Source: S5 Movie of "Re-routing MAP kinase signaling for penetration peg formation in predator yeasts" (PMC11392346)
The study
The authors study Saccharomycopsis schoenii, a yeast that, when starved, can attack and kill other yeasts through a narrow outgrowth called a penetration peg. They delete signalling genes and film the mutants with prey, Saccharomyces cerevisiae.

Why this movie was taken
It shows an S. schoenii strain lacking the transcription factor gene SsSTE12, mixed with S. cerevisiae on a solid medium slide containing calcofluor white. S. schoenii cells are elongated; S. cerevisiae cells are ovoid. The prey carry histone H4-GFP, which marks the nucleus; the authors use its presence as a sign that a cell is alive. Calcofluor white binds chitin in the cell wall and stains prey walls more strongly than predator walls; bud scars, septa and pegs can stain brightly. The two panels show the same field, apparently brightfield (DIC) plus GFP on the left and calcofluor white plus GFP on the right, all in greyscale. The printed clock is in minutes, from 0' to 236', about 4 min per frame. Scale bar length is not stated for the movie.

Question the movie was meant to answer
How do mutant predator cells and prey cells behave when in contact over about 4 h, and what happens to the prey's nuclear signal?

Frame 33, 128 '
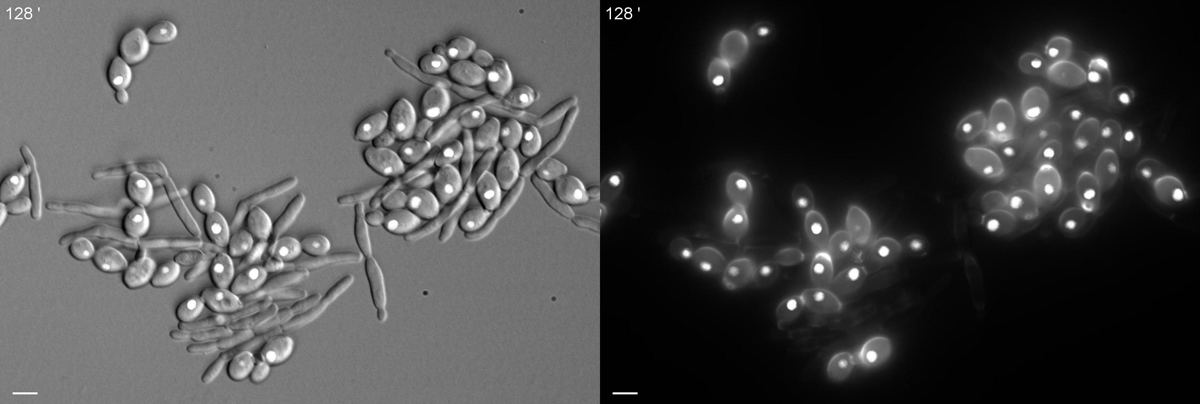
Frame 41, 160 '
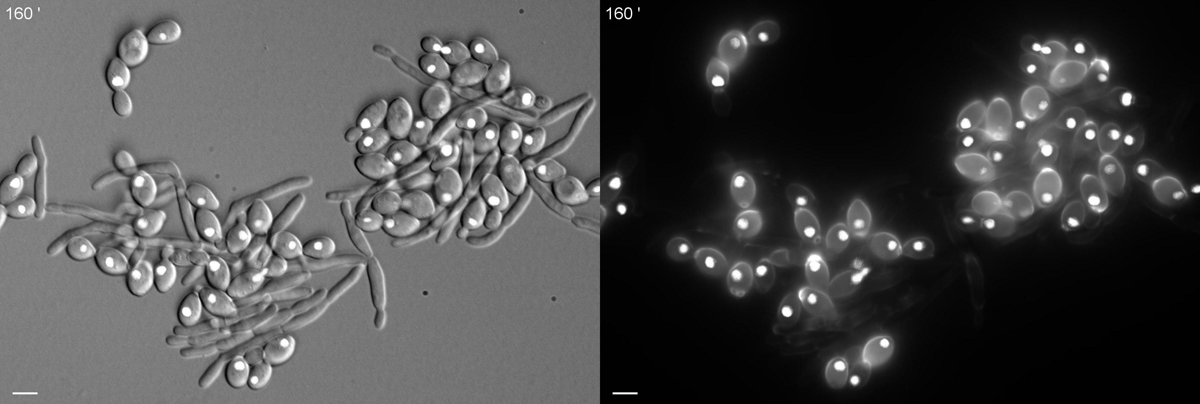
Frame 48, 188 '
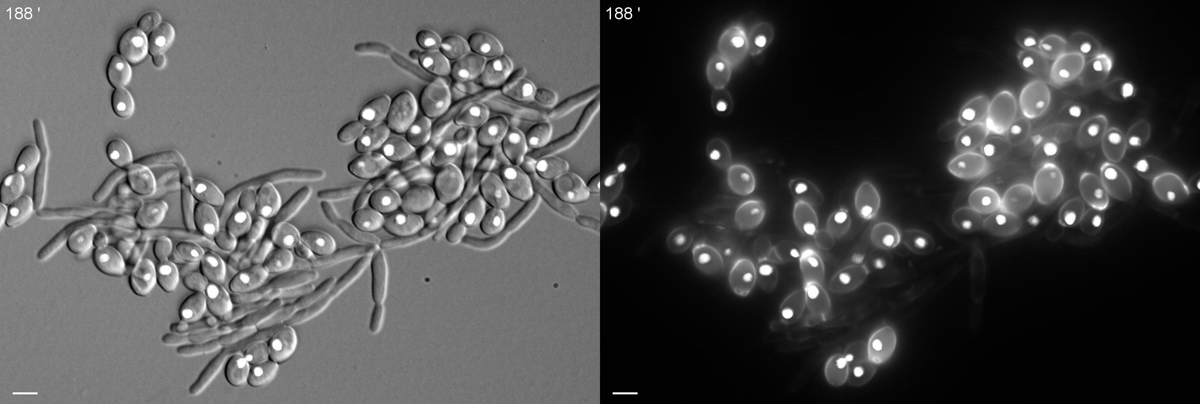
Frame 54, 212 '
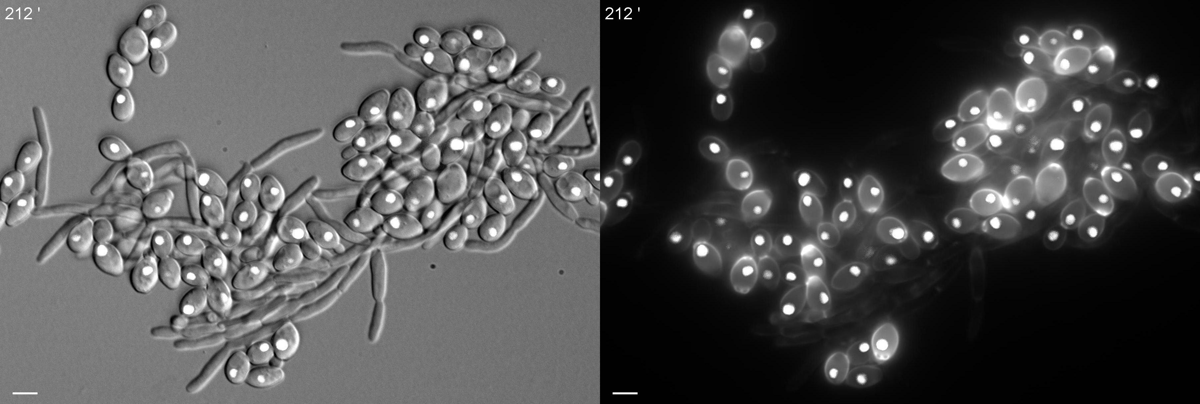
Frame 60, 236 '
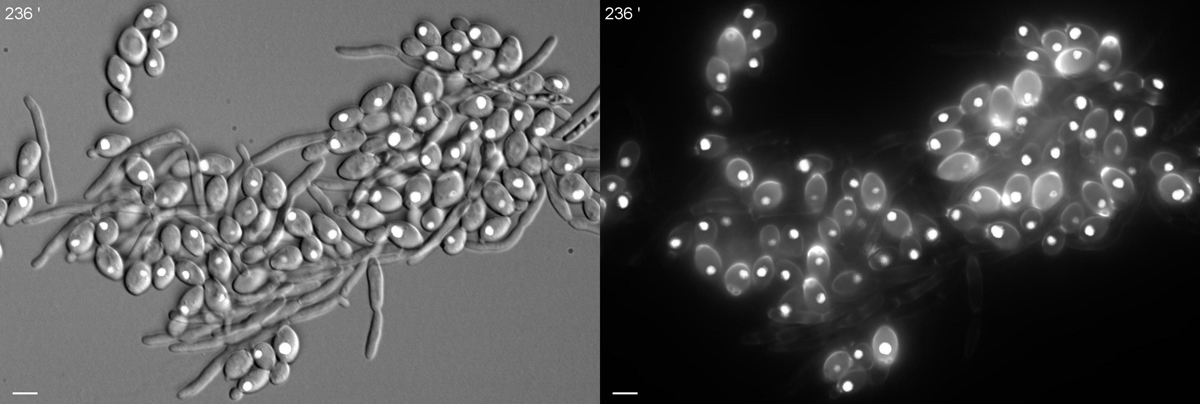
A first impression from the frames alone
A mutant predator abruptly hinges at its septum, turns dark and beaded, then detaches. Seen: the pair is smooth at 204'; by 208' it has bent sharply at the septum and the outer cell is dark and beaded; it has separated by 220' and never recovers. Known: sudden loss of turgor or cytoplasmic collapse changes DIC contrast within minutes, and a septum can seal off a damaged fungal compartment. Inference: one compartment ruptured or died while its partner survived. Possible causes are pressure from expanding prey, a weak septum or wall in the mutant, calcofluor or light stress, or starvation. In this field the predator visibly deteriorates while the prey thrive.

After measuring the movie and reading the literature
Two mutant yeast pairs collapse after dividing
In one film of a disarmed predator yeast, a cell turned dark and beaded within four minutes, just as its newly walled-off pair snapped apart, and a second pair collapsed later without a visible snap; snapping itself also happens in healthy pairs, including wild type.

What could not be tested comes first. There is no viability dye, no nuclear marker visible in these predators, no matched wild type, and no control without light or calcofluor. Rupture, death and any role of Ste12 are therefore untested, and mutant-specificity cannot be judged.

What is seen: two predator pairs in one ste12 movie collapse. In the first, a dividing wall is visible at 188-196'. Between 204' and 208' the angle between the cells jumps from about 32 to about 101 degrees, and the outer cell's roughness rises from at most 7.5 to 14.6, then 23.3. It narrows slightly, is free by 220' and stays beaded. Its partner is briefly beaded as well, and a bright calcofluor spot forms at the partner's free end. In the second, at 232', a walled pair becomes beaded, roughness doubling in one frame, with calcofluor near its wall rising one frame earlier; no snap is visible. A suspected third case failed measurement.

Bending is ordinary. Of three bends followed, one had collapse. Another ste12 pair in the same field kinks over 12-24 min after its wall appears and keeps a dim wall. A wild-type pair in S2 snaps about 20 min after its wall appears and keeps both nuclei. So separation is normal and the collapse needs explaining.

For the first pair, loss of integrity of a newly separated compartment is the leading account, about 50%, resting on one coincidence. The second pair fits less well, about 30%. Calcofluor and light stress, or starvation, remain serious, since both collapses are late. Turgor loss first, with bending as its result, cannot be ordered at 4-min sampling. Some numbers are weak: the neighbour's roughness reaches 11.7, overlapping the collapsed cell in two frames; axes were hand-placed; narrowing is about one pixel.

The paper uses this movie for lack of predation and reports no growth defect for ste12; none of Figs 3, 4, S3 or S4 scores predator collapse. CTS1 promoter activity is near zero in ste12, which does not favour excess CTS1 chitinase. The nearest paper opened shows fission yeast septum mutants lysing at daughter separation, one or both cells. What remains new is a two-case example in another yeast. The authors' 2-min DIC frames could order bend and beading; a permeability dye in wild type and mutant, with and without calcofluor and light, would decide cause.

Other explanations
1. Calcofluor (5 micrograms/ml throughout), repeated fluorescence exposure or starvation damages predators late, timing with separation being chance or a modifier: about 25%. For: 2 of 2 collapses fall after 200'. Against: most predators and prey in the field look normal to the end; medium is CSM. Untested.
2. Turgor loss first, from any cause, with the bend as its consequence: about 10%. For: same interval, order unresolved. Against: two healthy pairs bend without it.
3. Pressure from expanding prey: about 7%. For: crowded, inner end pinned. Against: wild-type snap in a looser group.
4. Living vacuolated or tilted cell, or focus: about 5%. For: no dye; inner partner's beading is transient. Against: outer cell beaded for 8 frames, detached, neighbours steady.
5. Attack by another predator: about 3%. For: calcofluor spot one frame before event 2. Against: no peg resolved; ste12 reported to lack pegs.
Excess CTS1 chitinase at the wall is not favoured: the CTS1 promoter is near zero in ste12 (S4 Fig), though measured on other media at population level.

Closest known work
Nearest: PMC12574955 (opened, passages): fission yeast ync13, rga7, rng10, ags1 and bgs4 mutants lyse during daughter-cell separation; one or both daughters lyse; septum defect shown in ync13. Same: compartment lost around separation. Differs: organism, genes, frequency, demonstrated lysis.
PMC4557417 (opened, passages): Candida albicans hyphae with propidium-iodide-positive end or middle compartments, including wild type with caspofungin (dead end compartments 3.09%, 4 h). Same: one dead compartment beside others. Differs: no separation timing.
PMC6508603 (opened, passages): S. schoenii predators scored as live or dead (shrunken/flattened); no event at septation in passages read.
PMC13608737 (opened, passages): Ste12 discussed for predation.
Not opened, abstracts only: PMC4214791, PMC10101105; PMC554099.
Left as new: only a two-case example in S. schoenii, death unproven.

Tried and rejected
Third collapse at frame 60: not supported. Abrupt bend as itself abnormal: rejected by two healthy pairs. Partner untouched: rejected. The earlier event 2 calcofluor value for frame 57 (85) came from the ROI border beside a prey nucleus; the tight ROI gives 41. The earlier event 1 baseline was contaminated by prey; the tight ROI gives 15-16 in frames 50-52 at the ROI corner, but this ROI is fixed and the septum was elsewhere then. Whole-field dark-pixel count rises with cell number and is not specific. Calcofluor inside the collapsed cell is not proof of dye entry. A full count of divisions was not possible because cells overlap.

